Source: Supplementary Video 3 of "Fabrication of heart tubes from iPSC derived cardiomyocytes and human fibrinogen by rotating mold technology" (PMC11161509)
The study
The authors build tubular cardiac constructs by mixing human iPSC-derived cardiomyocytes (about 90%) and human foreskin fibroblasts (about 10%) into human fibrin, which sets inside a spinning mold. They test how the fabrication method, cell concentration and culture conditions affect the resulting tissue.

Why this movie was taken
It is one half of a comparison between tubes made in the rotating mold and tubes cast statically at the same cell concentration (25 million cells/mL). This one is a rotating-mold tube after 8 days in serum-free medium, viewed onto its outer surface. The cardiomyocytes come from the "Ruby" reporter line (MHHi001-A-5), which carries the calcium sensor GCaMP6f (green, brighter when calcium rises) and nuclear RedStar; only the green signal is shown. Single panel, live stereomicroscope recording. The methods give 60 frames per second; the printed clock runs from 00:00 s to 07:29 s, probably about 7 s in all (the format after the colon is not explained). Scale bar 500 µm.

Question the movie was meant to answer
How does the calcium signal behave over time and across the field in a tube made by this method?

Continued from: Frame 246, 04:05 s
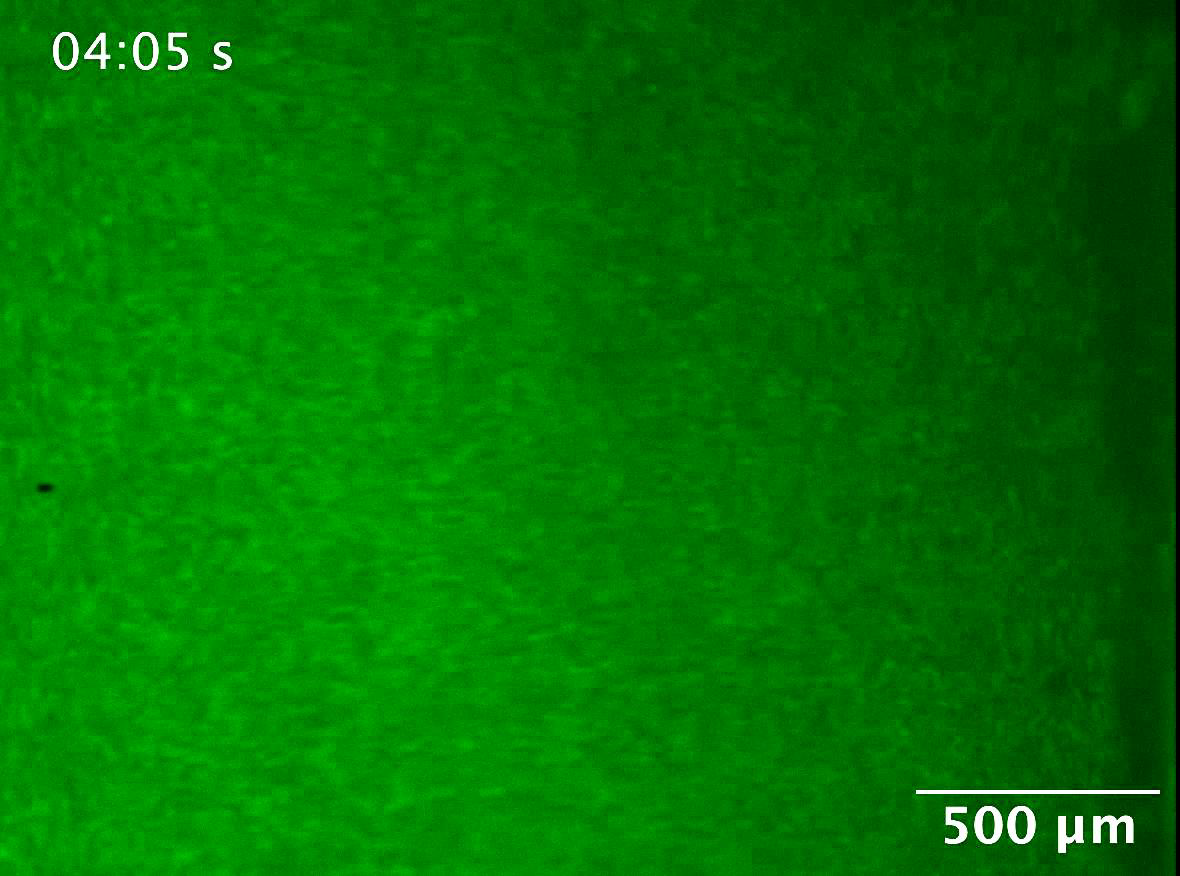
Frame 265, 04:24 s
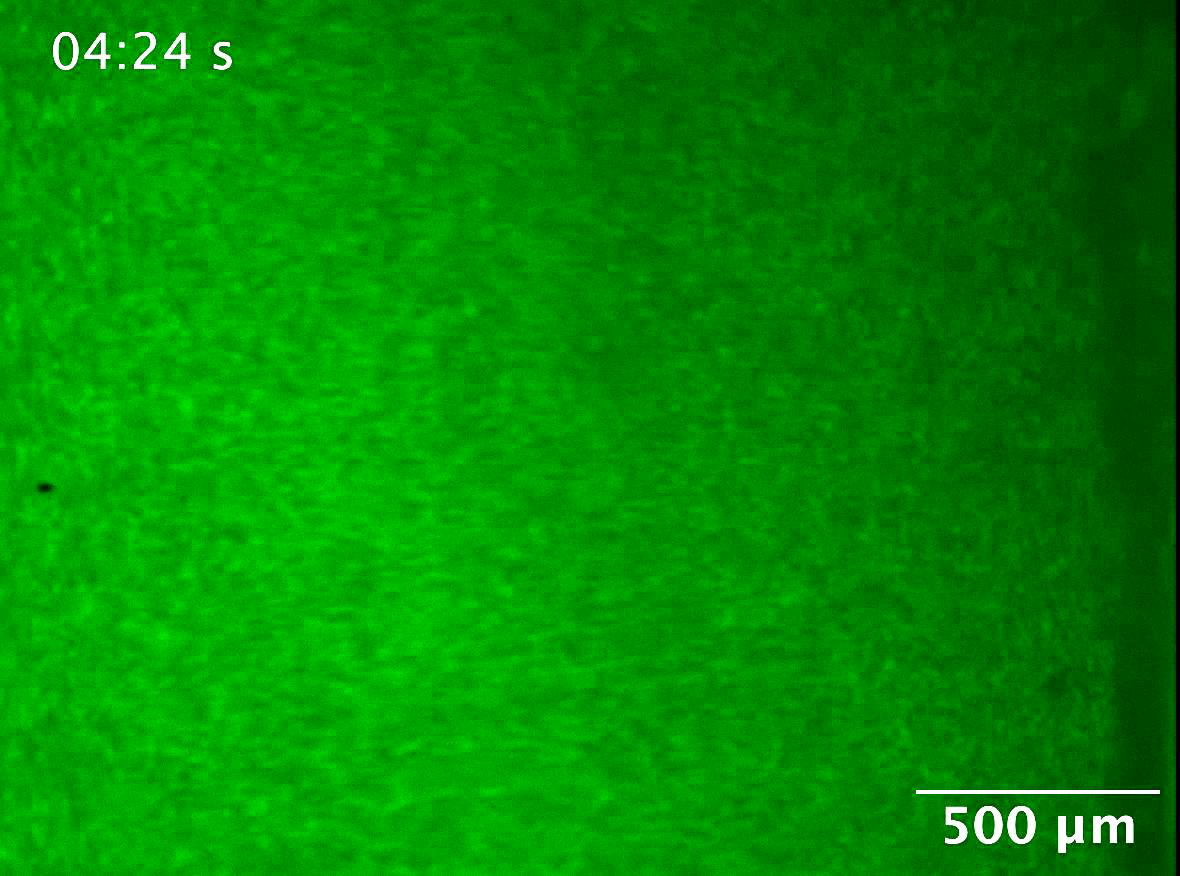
The cardiomyocytes end diastole and fire a sixth calcium transient, probably because another spontaneous action potential has opened L-type channels and triggered ryanodine-receptor release. GCaMP6f signal stays low to 04:11, is higher at 04:14, changes little to 04:21 and rises again by 04:24, the same two-step climb as in earlier beats. The rise comes slightly before the predicted 04:19, but within one image refresh, so it is not evidence of acceleration. Counted over five cycles, both the first rises and the tops give about 0.83 s per beat, or roughly 72 per minute.

At 04:14 the leading end has made about two thirds of its rise, most in the bright wall and less toward the border, while the far end has made about one third. By 04:24 all regions stand at the same relative height. Because each region is compared with its own range, dimmer light collection does not explain the lag. This is the same activation order as in the earlier beats. No region stays silent, as expected of coupled tissue, and the streaked texture shows no clear shortening.

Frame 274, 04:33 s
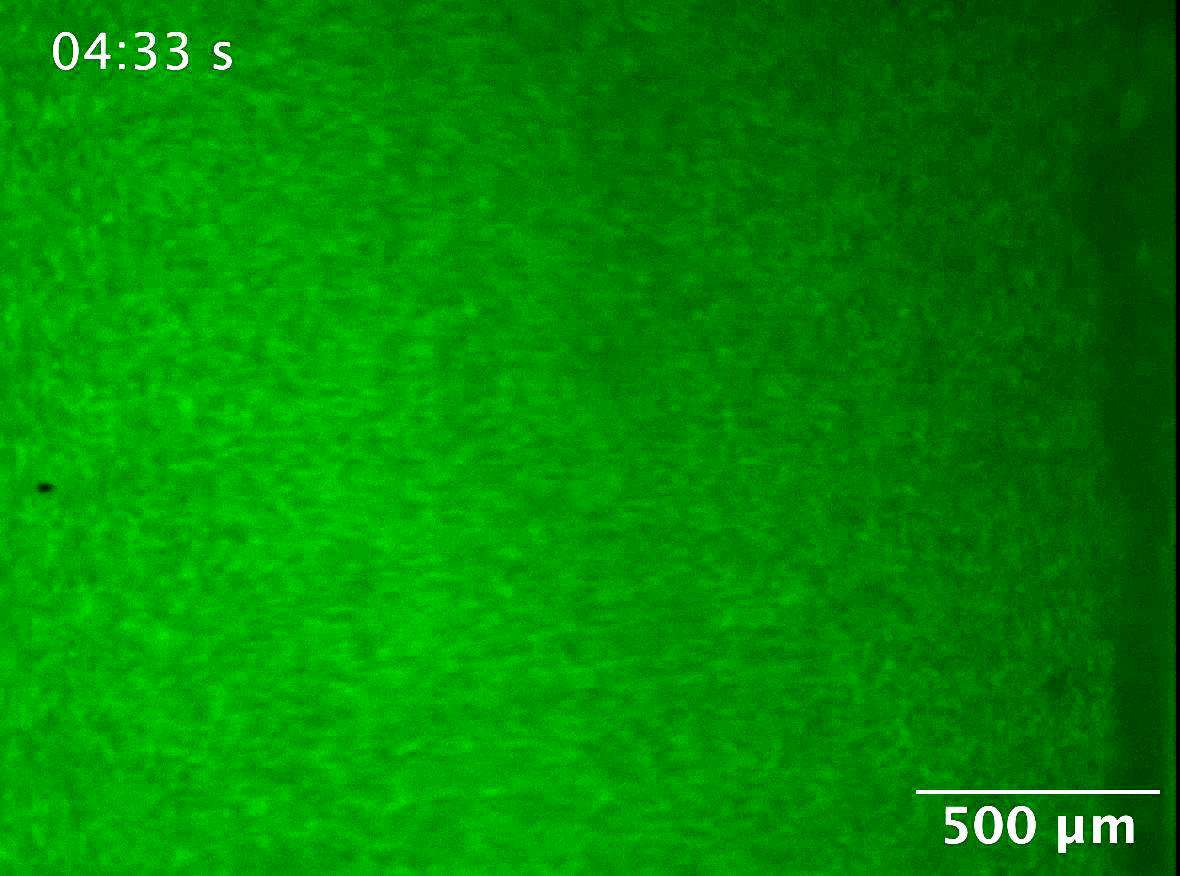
The cardiomyocytes give no new information over this interval. GCaMP6f signal is unchanged from 04:24 to 04:33 because one camera image is repeated, so neither a calcium plateau nor an early start of recovery can be read from it; the faint dimming in places is compression.

Earlier beats began to fall clearly about 0.17–0.28 s after their tops, so a flat interval of 0.15 s does not mean that this beat is longer. In that image the whole wall is near peak calcium with no silent patch.

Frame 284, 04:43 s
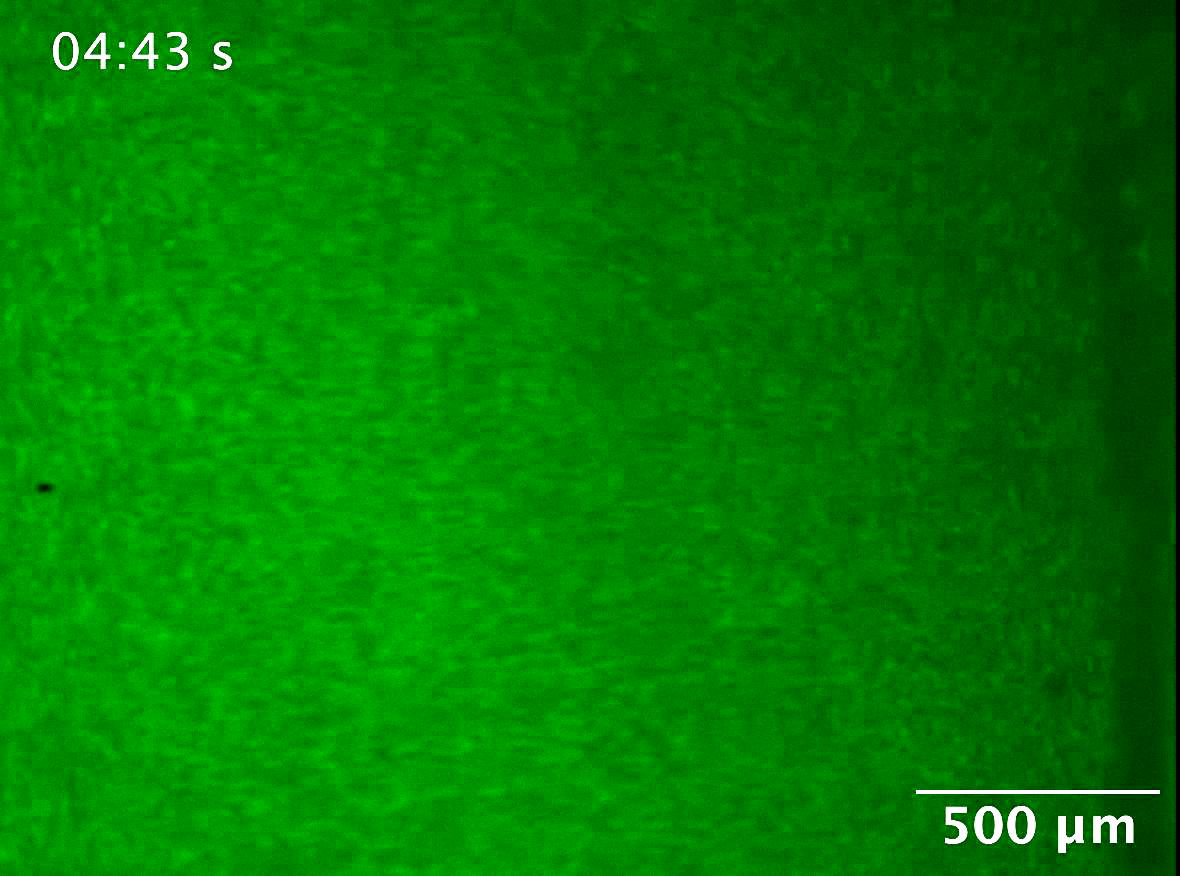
The cardiomyocytes leave the top of their sixth transient and clear calcium, probably because repolarization has closed the L-type channels and SERCA, with help from the sodium-calcium exchanger, now outpaces the waning release. GCaMP6f signal is already lower by 04:35, about 0.18 s after the top at 04:24, and lower again by 04:43, about 0.32 s after it. The start of decline matches the roughly 0.17–0.28 s seen before. Six beats now show much the same rise and fall, with no sign of calcium alternans at this coarse refresh.

Signal falls in both the bright wall and the dim zone near its border. By 04:43 the leading end keeps about a third of its gain and the far end about half, so cells activated first also recover first. The larger absolute loss in the bright wall reflects more collected signal there, not faster removal. The streaked texture stays in place, so any relaxation remains too small to see.

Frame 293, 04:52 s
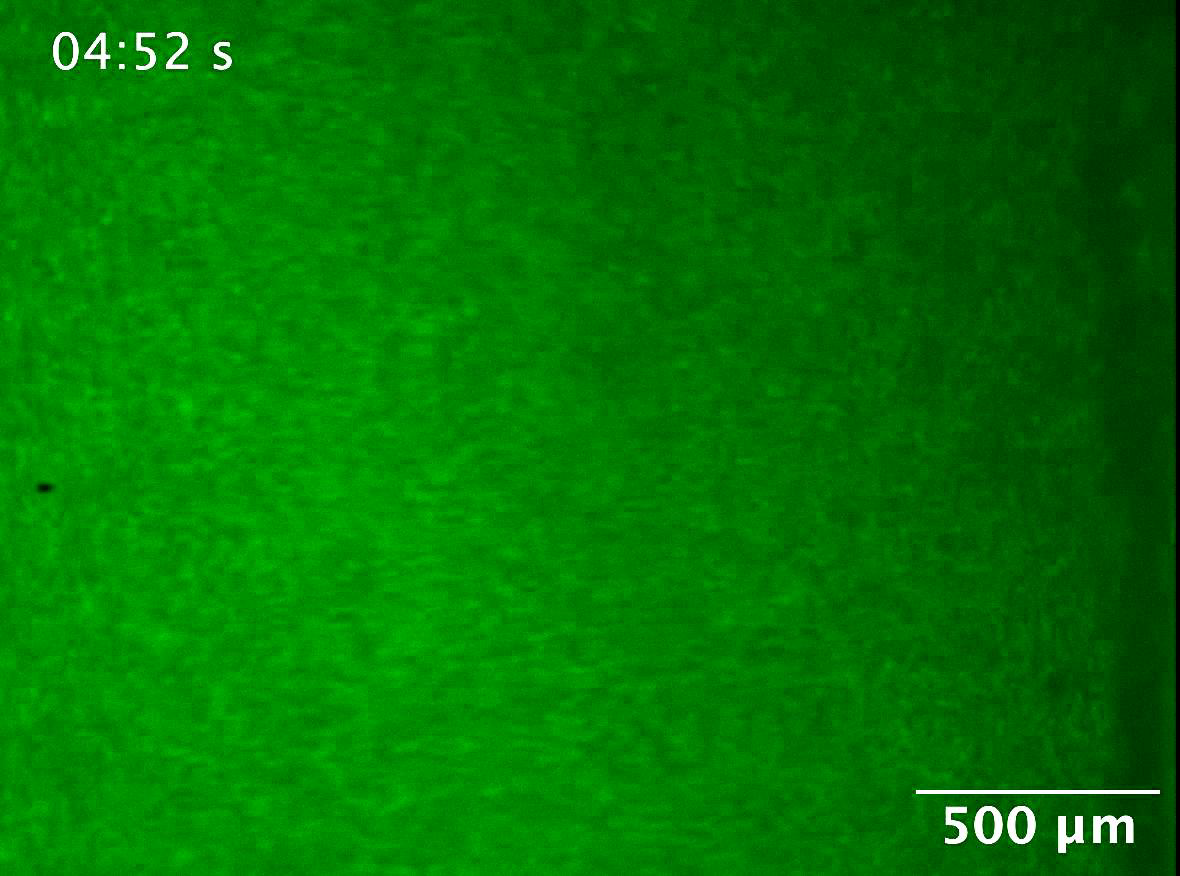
The cardiomyocytes carry their sixth transient further down toward diastole, with SERCA probably returning most of the released calcium to the sarcoplasmic reticulum while the sodium-calcium exchanger exports the rest. GCaMP6f signal is lower again at 04:52, about 0.47 s after the top at 04:24. The first, second and fourth beats reached their low steps after nearly the same delay, so calcium removal shows no sign of slowing over these beats, within the coarse image refresh.

Relative to their own range, the bright wall and the border zone lose about the same amount. The clearer difference runs along the border: the leading end is nearly at rest, whereas the far end keeps almost a fifth of its gain, again the order of activation. No patch fires early, and the streaked texture shows no clear movement. If the rhythm of about 0.83 s holds, the next rise should begin near 05:04.

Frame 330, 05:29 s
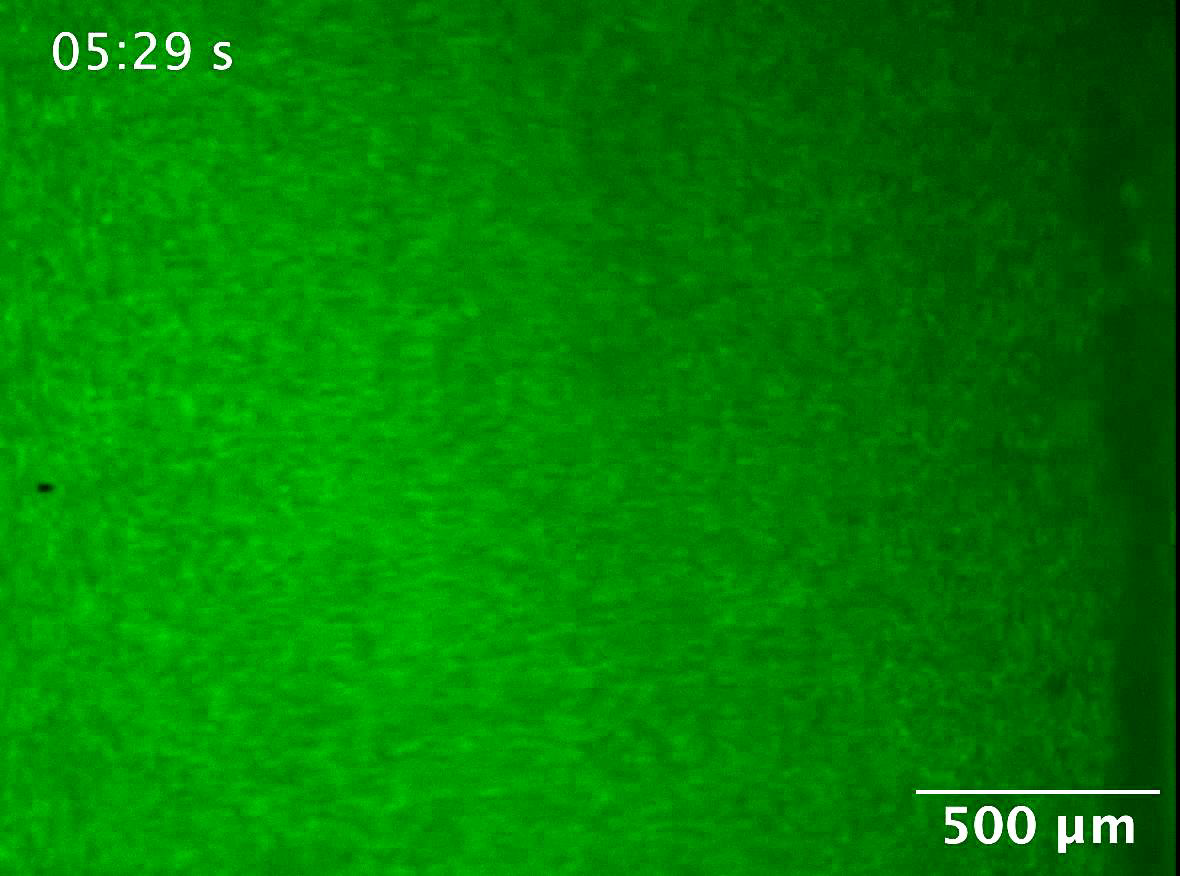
The cardiomyocytes pass from diastole through a seventh calcium transient and begin recovering, so the pacemaking and the calcium cycling behind it remain regular. GCaMP6f signal is low over most of the wall at 04:58 and 05:04, but by 05:04 the leading end has already begun to rise while the far end is still falling to rest. The whole wall is clearly higher by 05:10 and still high at 05:23. This matches the predicted start near 05:04. Six cycles between first clear rises now average about 0.85 s, or roughly 71 beats per minute.

By 05:29 the cells are clearing calcium, with signal lower across the lit wall but still above its level at 04:52. SERCA and the sodium-calcium exchanger are the probable cause, as in earlier beats.

At 05:10 the leading end is about 90% of the way up and the far end about 60%, and the far end catches up by 05:20. This sequence has now held in all seven beats, as expected if excitation always enters from one side. No patch stays silent, and the streaked texture still shows no clear shortening.

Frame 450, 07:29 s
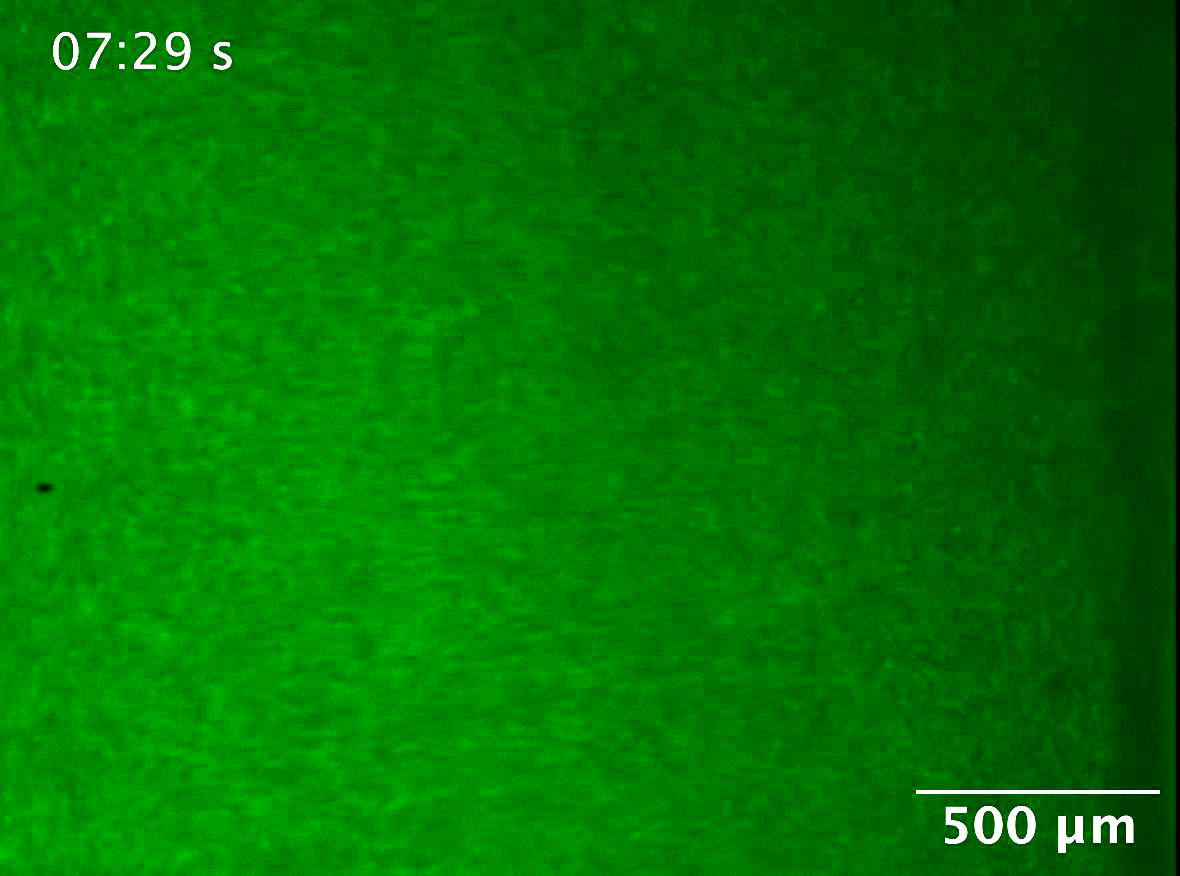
The cardiomyocytes finish their seventh transient and fire two more, the eighth and ninth, so no beat is missed. GCaMP6f signal is back at rest by 05:46, rises at 05:57, peaks from 06:06 and is low again at 06:33. The next transient begins at the leading end by 06:43, involves the whole wall at 06:52, tops out near 07:00 and falls through 07:10, 07:19 and 07:29. SERCA and the sodium-calcium exchanger probably remove the released calcium each time. The single blank frame at 05:41 is not tissue signal.

Eight cycles between first clear rises average about 0.85 s, roughly 71 beats per minute, consistent with steady, probably spontaneous pacemaking. The slightly lower top of the ninth beat probably reflects when the images fell within it, since the resting level has not changed.

Both beats keep the earlier order: the leading end rises first and falls first, and the far end follows. The wall therefore behaves as coupled tissue activated from one side in all nine beats, although its true conduction speed stays uncertain. The streaked texture never shows clear shortening, so contractile force cannot be judged here.

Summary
The wall of this tube is human fibrin holding iPSC-derived cardiomyocytes, which carry GCaMP6f, and unlabelled fibroblasts. The cardiomyocytes fire nine calcium transients in about 7.5 s, with clear rises at 00:05, 00:52, 01:47, 02:33, 03:28, 04:14, 05:10, 05:57 and 06:52. The mean period is about 0.85 s, or 71 beats per minute, probably spontaneous because no pacing is described.

In cardiomyocytes generally, an action potential opens L-type channels, ryanodine receptors release stored calcium, and SERCA and the sodium-calcium exchanger then remove it. Here GCaMP6f signal climbs about 20–25% above rest within one or two camera images, begins to fall within about 0.2–0.3 s of the top and is low after about 0.5 s. Every region joins every beat, with no silent patch, missed beat or extra firing, which suggests electrical coupling, probably through gap junctions. No clear shortening accompanies the beats.

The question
The movie answers this largely. In time, calcium rises and falls regularly, as the nine bands of the kymograph and the low and high frames at 00:00 and 04:24 show. Across the field, the wall acts as one coupled tissue, but not quite simultaneously: in all nine beats the same end of the field rises first and falls first. The far end follows about 80 ms later in the bright wall and about 40 ms later near the border. The partly activated frame at 02:37 shows this best.

A new image appears only about every 0.15 s, so upstroke time and true transient shape remain unresolved. The apparent speed, 1.5–3 cm/s, is uncertain because line-by-line exposure may add to the lag. Baseline glow prevents absolute calcium levels. In the paper's statically cast counterpart, small groups of cells flicker independently with no shared pulse. That agrees with better coupling after rotation, but it is one tube of each kind, filmed at different magnifications.

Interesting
1. Excitation seems to enter repeatedly from one end: before some beats, that end brightens while the rest is still at rest. Confidence in the order is good. It is moderate that this is conduction, because line exposure cannot explain why border cells lag the bright wall at that end, and a sister rotated tube shows a smaller lag in the opposite sense. The apparent speed is below the 9–21 cm/s reported elsewhere (PMC7844414, PMC8086556). High-speed voltage imaging, repeated with the camera turned 90°, would give the true speed, and connexin-43 staining would test the coupling route.

2. The wall cycles calcium without clear shortening; any beat-locked displacement of the texture is below about 1 µm. Stiff fibrin, immature myofilaments or fixed tube ends could explain this. I am fairly confident that movement is small here, but not about force. Pressure or force recording with calcium imaging, with and without a myosin inhibitor, would test it.

3. Streaks lie roughly across the visible border, so cells may align around the circumference if that border is the tube's long edge. Confidence is low, since cells are unresolved and image processing may create streaks. Confocal actinin and fibrin imaging in rotated and static tubes would test alignment and its cause.

